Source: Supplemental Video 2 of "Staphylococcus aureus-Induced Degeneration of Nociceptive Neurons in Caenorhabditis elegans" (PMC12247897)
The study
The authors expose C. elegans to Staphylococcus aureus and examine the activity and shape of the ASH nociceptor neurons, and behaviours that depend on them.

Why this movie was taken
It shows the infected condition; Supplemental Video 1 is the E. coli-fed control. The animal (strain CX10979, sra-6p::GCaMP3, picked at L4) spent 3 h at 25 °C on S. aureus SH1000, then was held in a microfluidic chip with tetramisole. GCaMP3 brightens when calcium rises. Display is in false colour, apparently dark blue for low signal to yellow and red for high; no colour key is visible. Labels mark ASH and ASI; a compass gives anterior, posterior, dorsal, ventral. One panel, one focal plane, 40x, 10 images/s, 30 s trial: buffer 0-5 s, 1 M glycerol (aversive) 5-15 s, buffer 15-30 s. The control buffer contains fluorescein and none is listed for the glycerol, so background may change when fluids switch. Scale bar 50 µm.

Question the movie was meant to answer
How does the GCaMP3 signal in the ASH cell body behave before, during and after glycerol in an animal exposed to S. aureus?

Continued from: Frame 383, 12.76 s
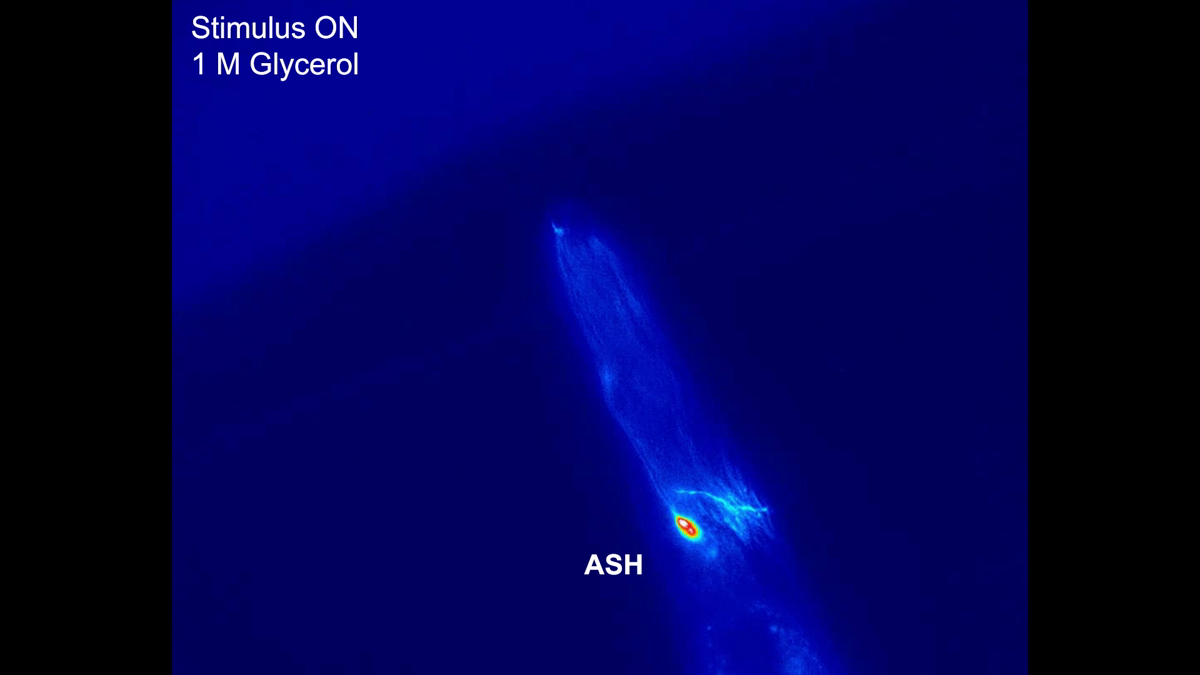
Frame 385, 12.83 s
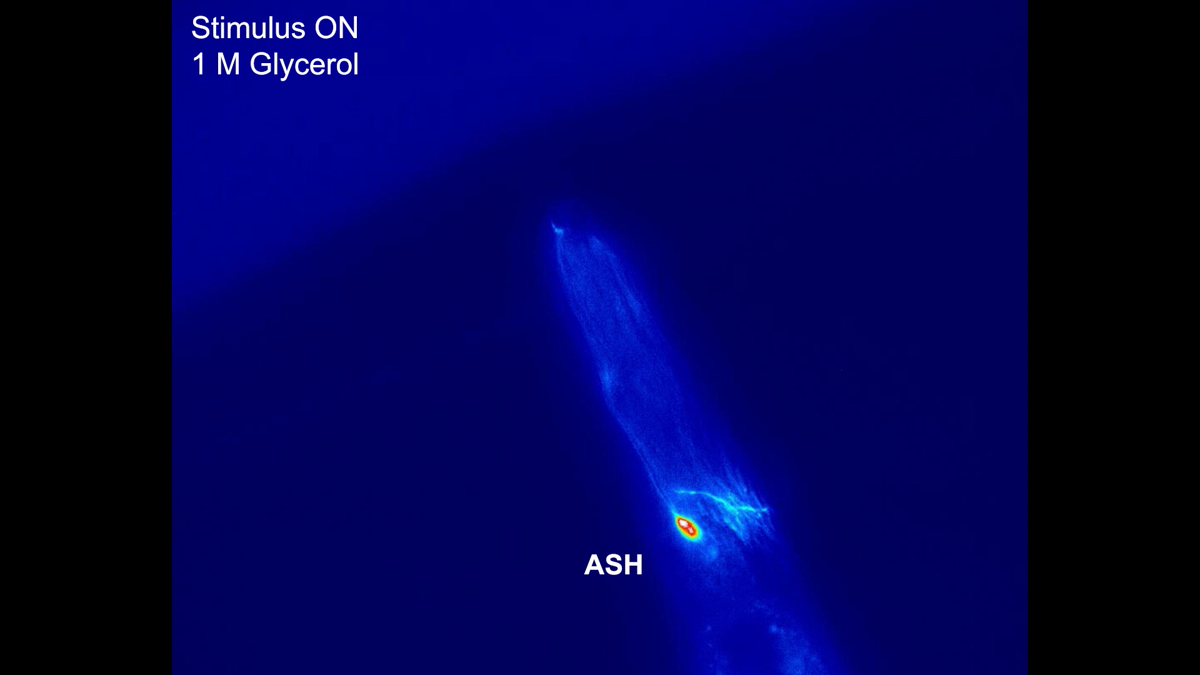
ASH stays in its high-calcium state, about 7.4 s after glycerol reached the nose. The GCaMP3 signal in its cell body keeps the same extent and the same two spots at the top of the display range, and the dendrite, nose ending and nerve-ring process do not change. Because 0.07 s is less than one camera interval, this neither shows a plateau nor ends the rise noted earlier.

The fluorescein stream still lies clear of the nose, so the cilium is probably still in glycerol and receptor current may still be holding ASH depolarized. The next informative moment is the return to buffer, due at 15 s but perhaps about 0.4 s later at the nose if the delay matches the onset. A fall would show calcium being cleared once the drive stops, although other work has reported a second ASH calcium rise on removal of glycerol, which clipping here could hide.

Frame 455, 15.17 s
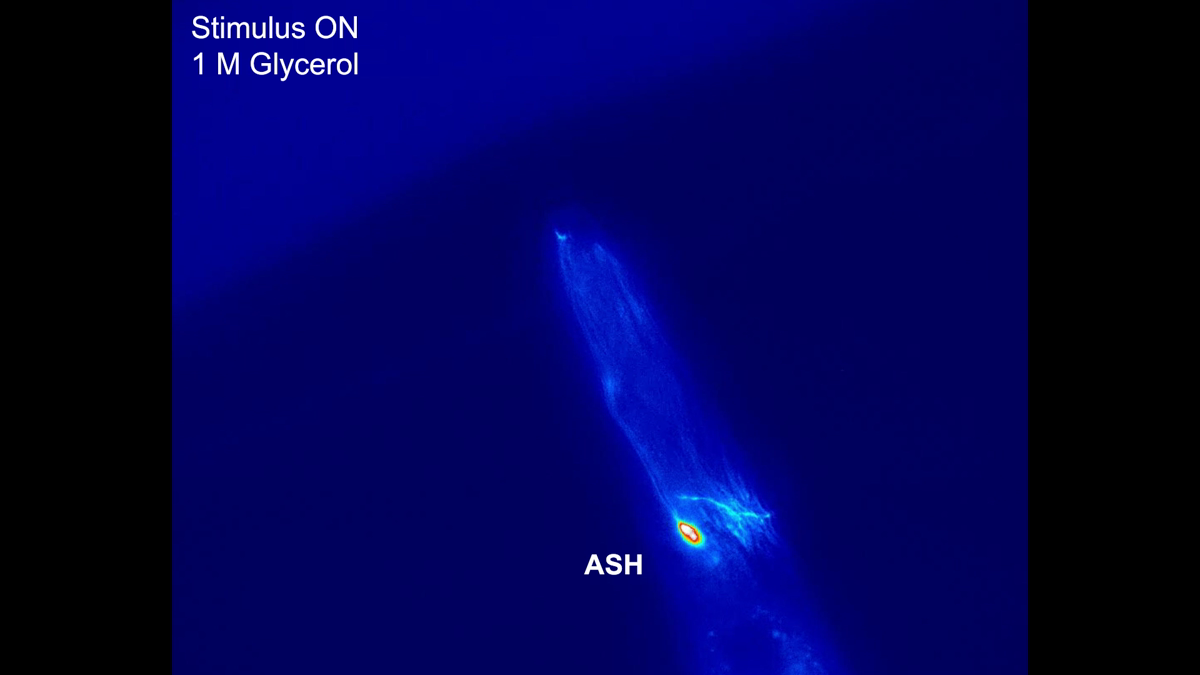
ASH is still gaining calcium almost 10 s after glycerol reached the nose, but much more slowly than at first. The two spots at the top of the display range in its cell body widen and join over about 2 s, until they fill most of the core. The gain continues without a new jump or a dip, at roughly a quarter of the rate seen between 9 and 11 s. Clipping hides how fast the core itself is rising, but the unclipped margin of the soma slows too, so entry and removal of calcium are probably approaching balance, perhaps because receptor current has partly adapted. The nerve-ring process has already levelled off, which suggests axonal calcium is held near a plateau while the soma still fills.

The nominal 15 s switch has passed, but the fluorescein stream still lies clear of the nose, so the cilium is probably still in glycerol and this is not yet an off response. The head slides slowly backward by about 2 µm, nose and soma together with little change in the distance between them, which fits residual muscle contraction or fluid pressure better than osmotic shrinkage. The dendrite changes little, making refocusing an unlikely sole cause of the soma's gain.

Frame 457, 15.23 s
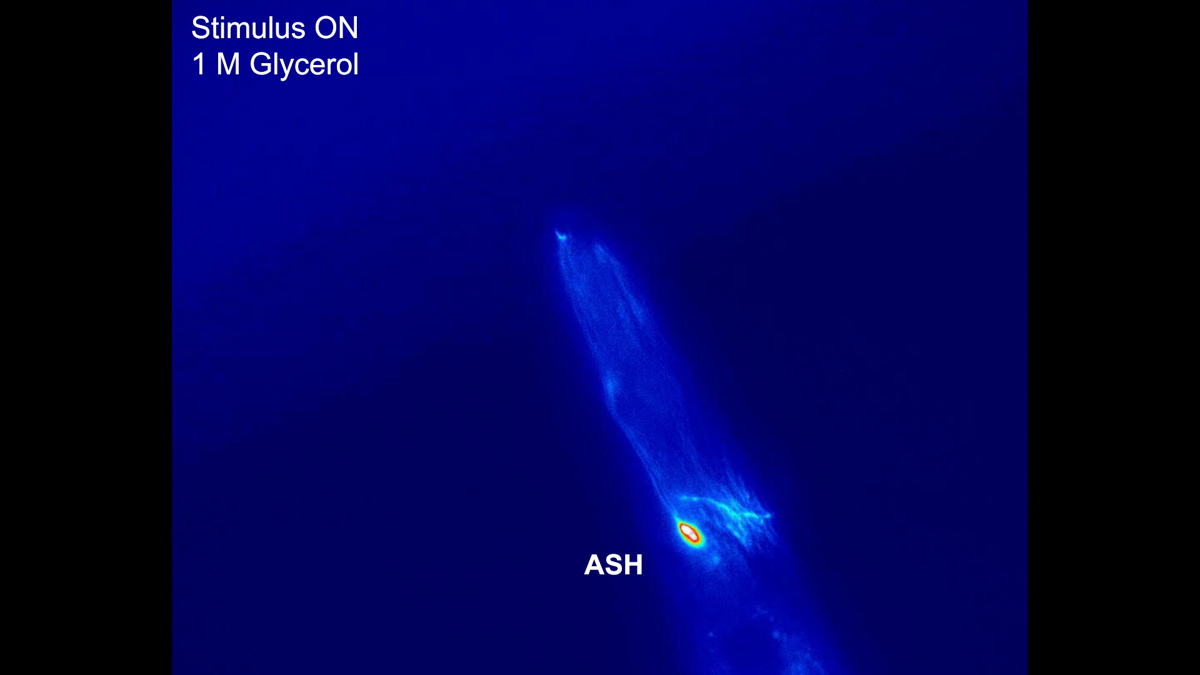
ASH's cilium is probably just beginning to lose its stimulus, as buffer starts to return about 9.8 s after glycerol arrived. The sharp edge of the fluorescein stream ahead of the nose breaks into a broad, faint gradient that reaches back to the tip and along one side of the head. The nose therefore probably sits in a mixture, or the edge swept past within one camera exposure, so glycerol at the cilium may be falling but is unlikely to be gone. The authors' label still reads ON, and the switch lags the nominal 15 s by about 0.2 s, somewhat less than at onset.

ASH's soma stays at its high GCaMP3 level, and the nose ending and nerve-ring processes do not change. That is expected: even if receptor current drops now, calcium clearance and GCaMP3 unbinding need longer to show. Any fall or off response should be timed from about 15.2 s, allowing for some fluorescein glow added over the head.

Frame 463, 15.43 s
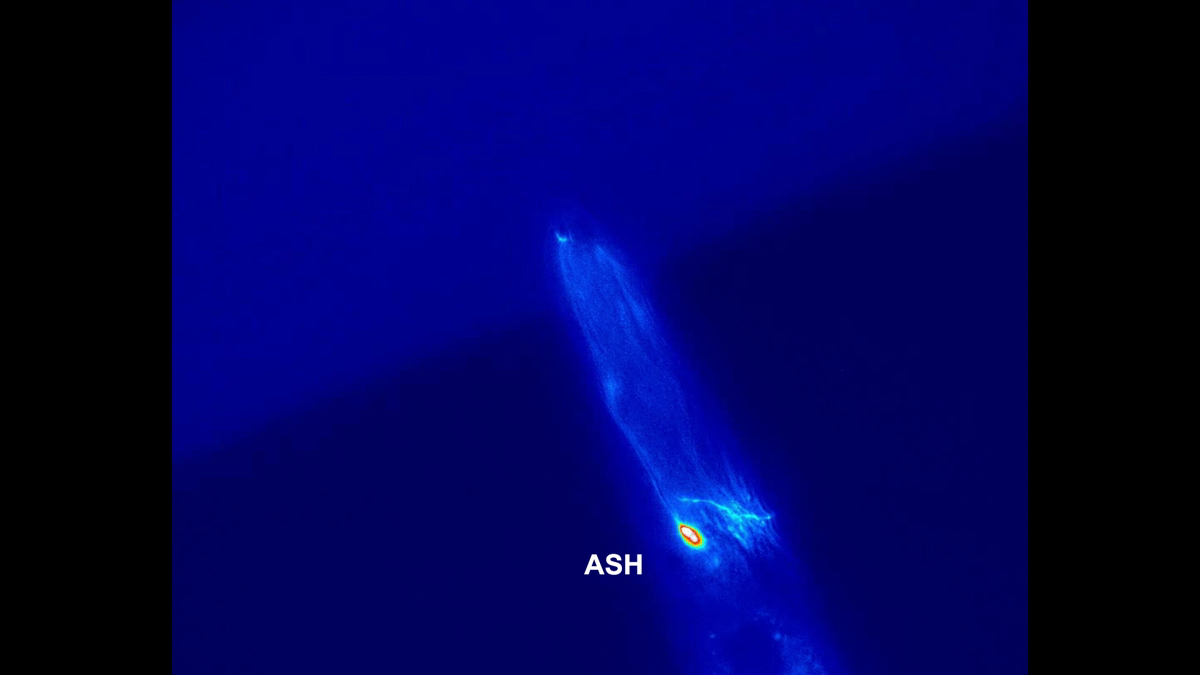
ASH's cilium is now probably back in buffer, so the osmotic drive should be ending after about 10 s of exposure. The fluorescein stream advances over 0.2 s from a faint gradient at the nose to an even glow with a sharp edge lying behind the tip, and the authors' stimulus label goes off. The mixture seen at 15.23 s was therefore a brief transition. Any off response is better timed from about 15.4 s than from the 15.2 s I gave, which makes the delay similar to that at onset.

ASH's soma keeps its high GCaMP3 level, with the core still at the top of the display range. TRPV channels may already be closing, but calcium clearance and GCaMP3 unbinding are too slow to show yet. The slight brightening around the anterior head is most likely fluorescein, not calcium. The nose does not extend, and its distance from the soma is about the same as before glycerol, so there is no sign that the head had shrunk osmotically.

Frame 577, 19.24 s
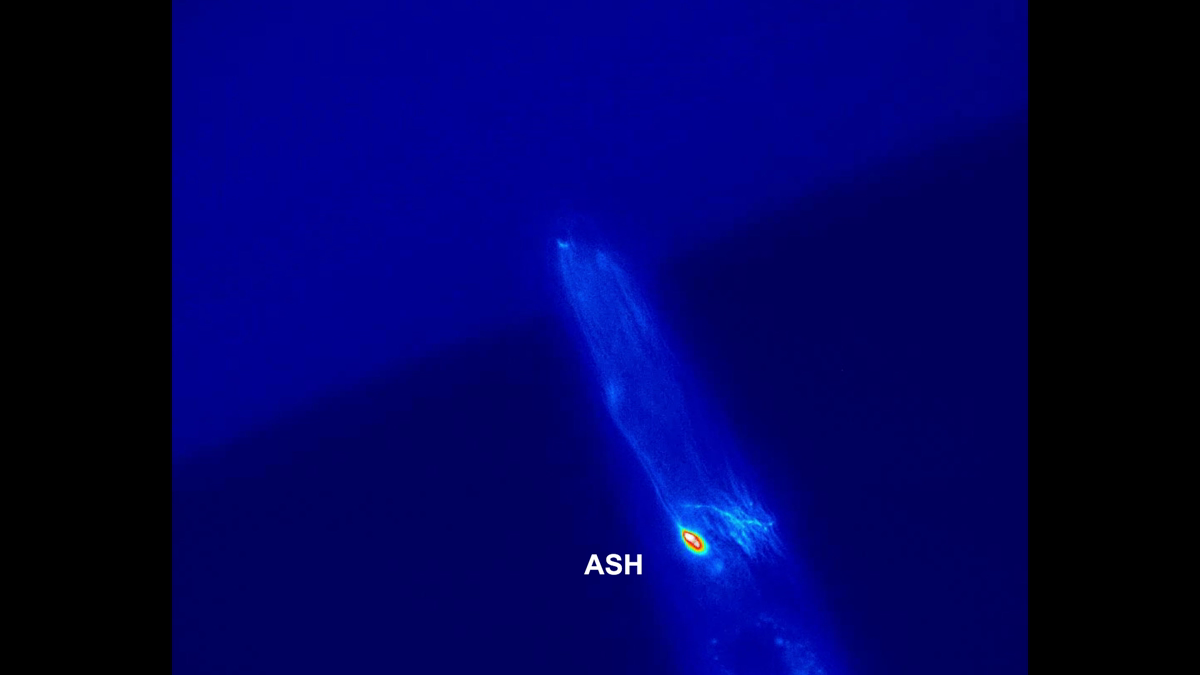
ASH's cell body holds its high calcium for about 1.5 s after buffer returns, then begins to lose it. The region at the top of the display range widens slightly to a maximum near 17 s, starts to shrink by about 17.5 s, and narrows by 19.2 s, when its two parts start to separate again. The small extra rise could be lag, with residual depolarization and slow GCaMP3 unbinding outlasting the stimulus, a small off response, or partly the returned fluorescein glow. It continues the earlier slowing climb without a dip or distinct jump, so a separate off response is not shown, though clipping could hide one.

The later fall probably means that pumps and exchangers now remove calcium faster than it enters. The nerve-ring process falls sooner in proportion, losing about a third of its apparent gain by 19.2 s, as expected if calcium clears faster from a thin process than from the soma. The nose ending and dendrite also dim, so a focus change may contribute, but gut granules hold their level. ASH remains well above baseline almost 4 s after washout, so recovery has only begun. The nose and soma slide backward by similar amounts, which favours whole-head movement over osmotic shrinkage.

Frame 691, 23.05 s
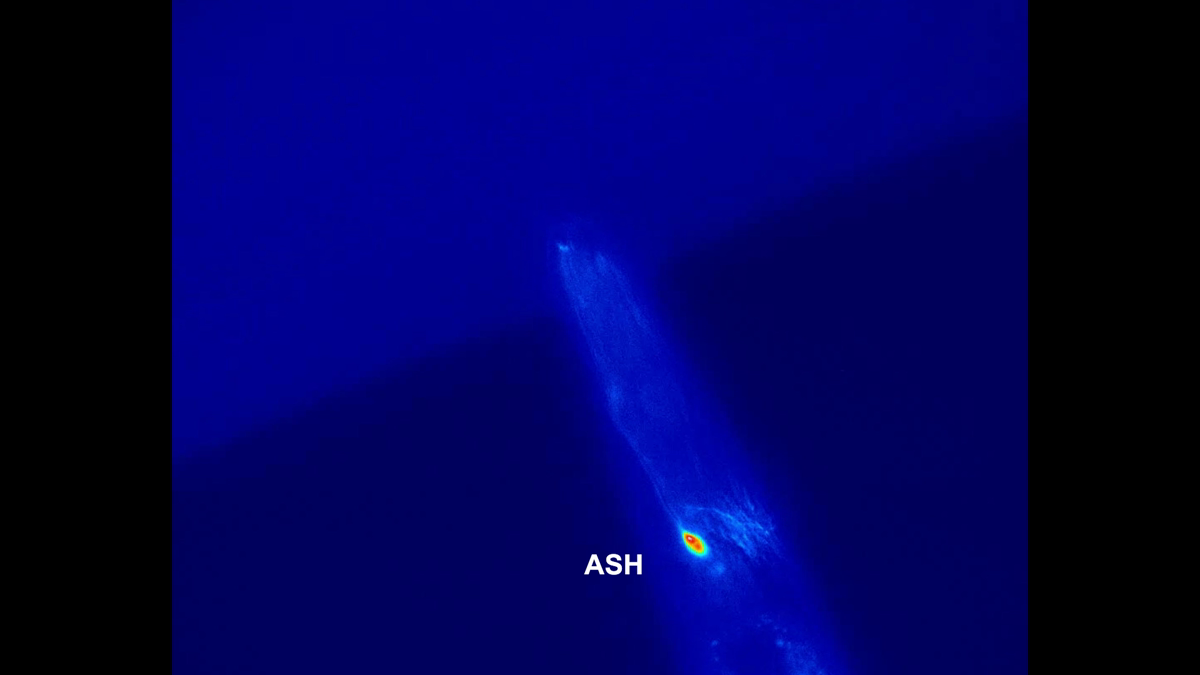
ASH is now clearing calcium from its cell body, steadily and over seconds, about 7.6 s after buffer returned to the nose. The GCaMP3 region at the top of the display range shrinks throughout: its posterior part drops out around 20.5-21 s, and the anterior part dwindles to almost nothing by 23 s. The anterior part was also the first to reach the top, so this order probably reflects the brightest part of the soma rather than a calcium wave.

With receptor drive gone, voltage-gated channels have probably largely closed, while pumps and exchangers restore calcium. The smooth fall shows no second rise, which weakens the case for a late off response. The core has returned only to roughly its level near 11 s, so recovery is incomplete.

The main nerve-ring process and nearby fibres also fade, fitting falling axonal calcium, but the head tissue dims slightly too, so bleaching or focus drift may contribute. Whether this recovery is slow for ASH needs the E. coli control.

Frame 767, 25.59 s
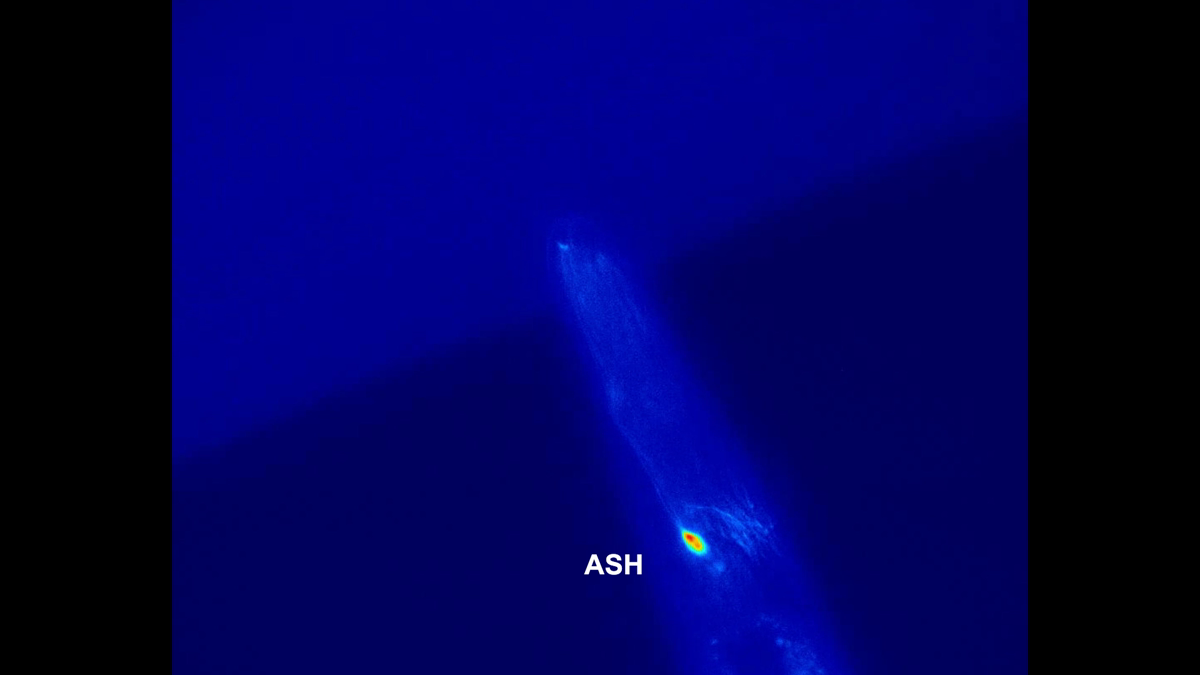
ASH keeps clearing calcium from its cell body, now about 10 s after buffer returned to the nose. The last of the GCaMP3 signal at the top of the display range disappears by about 24 s. The hot core then cools and shrinks gradually, with the anterior part staying strongest, as it was during the rise. With the core no longer clipped, this is a more trustworthy view of the fall: it is smooth and shows no rebound, so a late off response looks still less likely.

Pumps and exchangers probably still outpace a small remaining calcium entry, with GCaMP3 unbinding adding little delay on this timescale. The head and soma barely move, which makes displacement a poor explanation, though the slight dimming of nerve-ring fibres and head tissue leaves room for some bleaching. ASH has come back roughly to where it was near 10 s, about half-way up its rise, so clearance in this infected animal remains incomplete.

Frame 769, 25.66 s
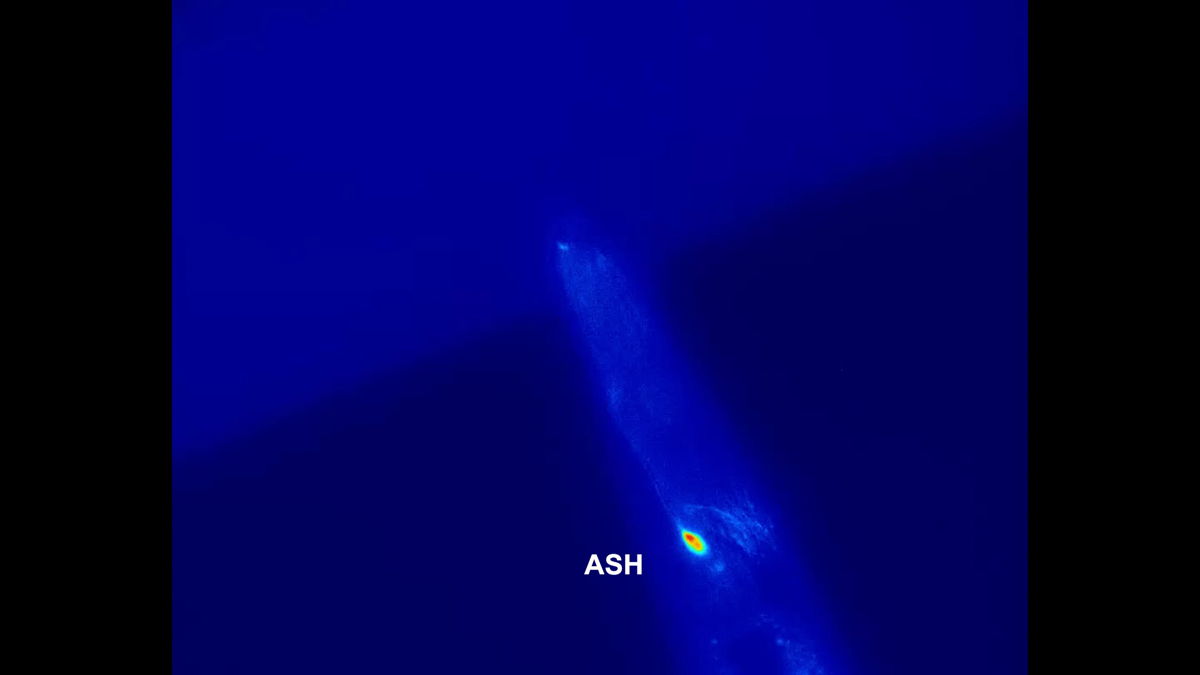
ASH shows no measurable step in its recovery here: its cell body keeps the same GCaMP3 level, with the anterior part of the core still strongest. At the slow rate of decline seen over the past several seconds, calcium pumps and exchangers would remove too little in 0.07 s, less than one camera interval, to show. The unchanged soma therefore does not mean that clearance has stalled above baseline.

The fluorescein-containing buffer still surrounds the nose with its edge in the same place, so the cilium is probably still free of glycerol and nothing suggests renewed osmotic drive. The dendrite, nose ending and nerve-ring processes stay in position; their slight loss of fine texture is shared with the surrounding head tissue and is not a calcium change in ASH. About 4 s of the trial remain to show whether the soma gets back to its pre-glycerol level.

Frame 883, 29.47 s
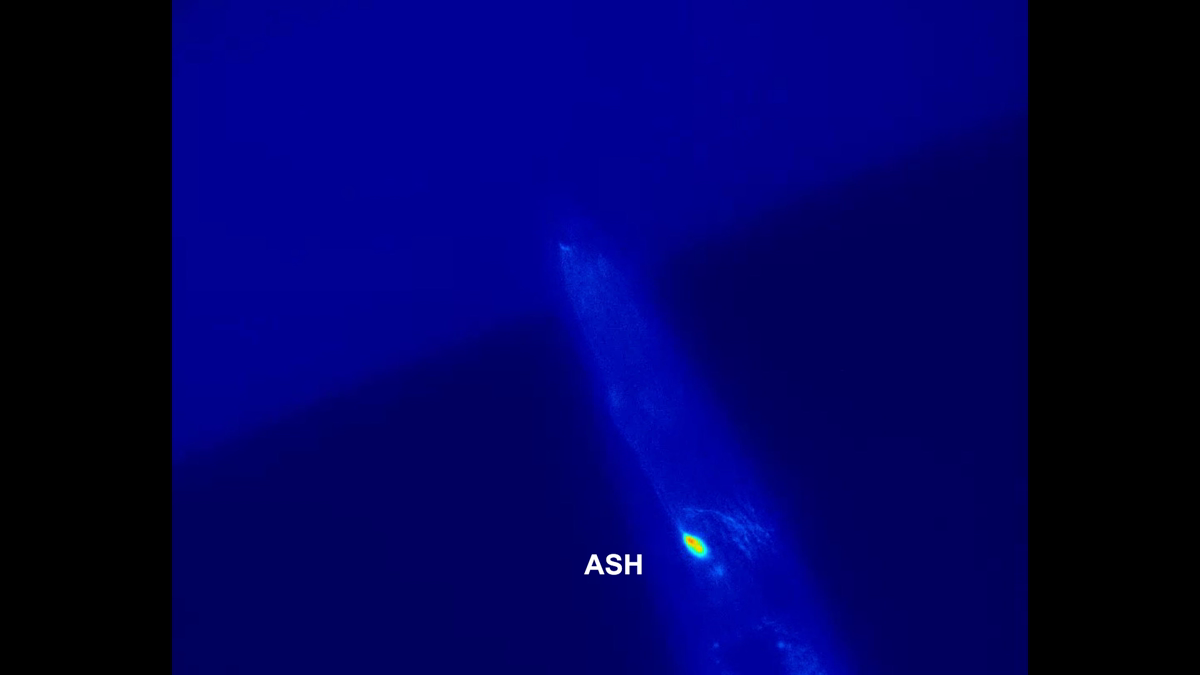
ASH is still clearing calcium as the trial ends, about 14 s after buffer returned to the nose. The hottest part of the GCaMP3 signal in its cell body shrinks and weakens gradually from 25.7 to 29.5 s, leaving a small, still-hot core. The fall slows as it proceeds, as expected when less calcium remains to be pumped. No rebound appears, so a late off response is now unlikely, although clipping could have hidden an early one. Pumps and exchangers probably still remove slightly more calcium than leaks in through mostly closed voltage-gated channels.

The nose ending and nearby head tissue dim a little too, and the soma slips slightly backward, so bleaching or focus drift may account for part of this decline; gut granules do not dim, which argues against a general loss of light. ASH is approaching its pre-glycerol state but is still somewhat above it, by about a quarter of its rise as far as the display scale allows a reading.

In this S. aureus-exposed animal, ASH therefore rests steadily, responds with a slow, sustained calcium rise, and comes most of the way back over more than 12 s. Only comparison with the E. coli control, ideally across many animals, can show whether infection altered any of these phases.

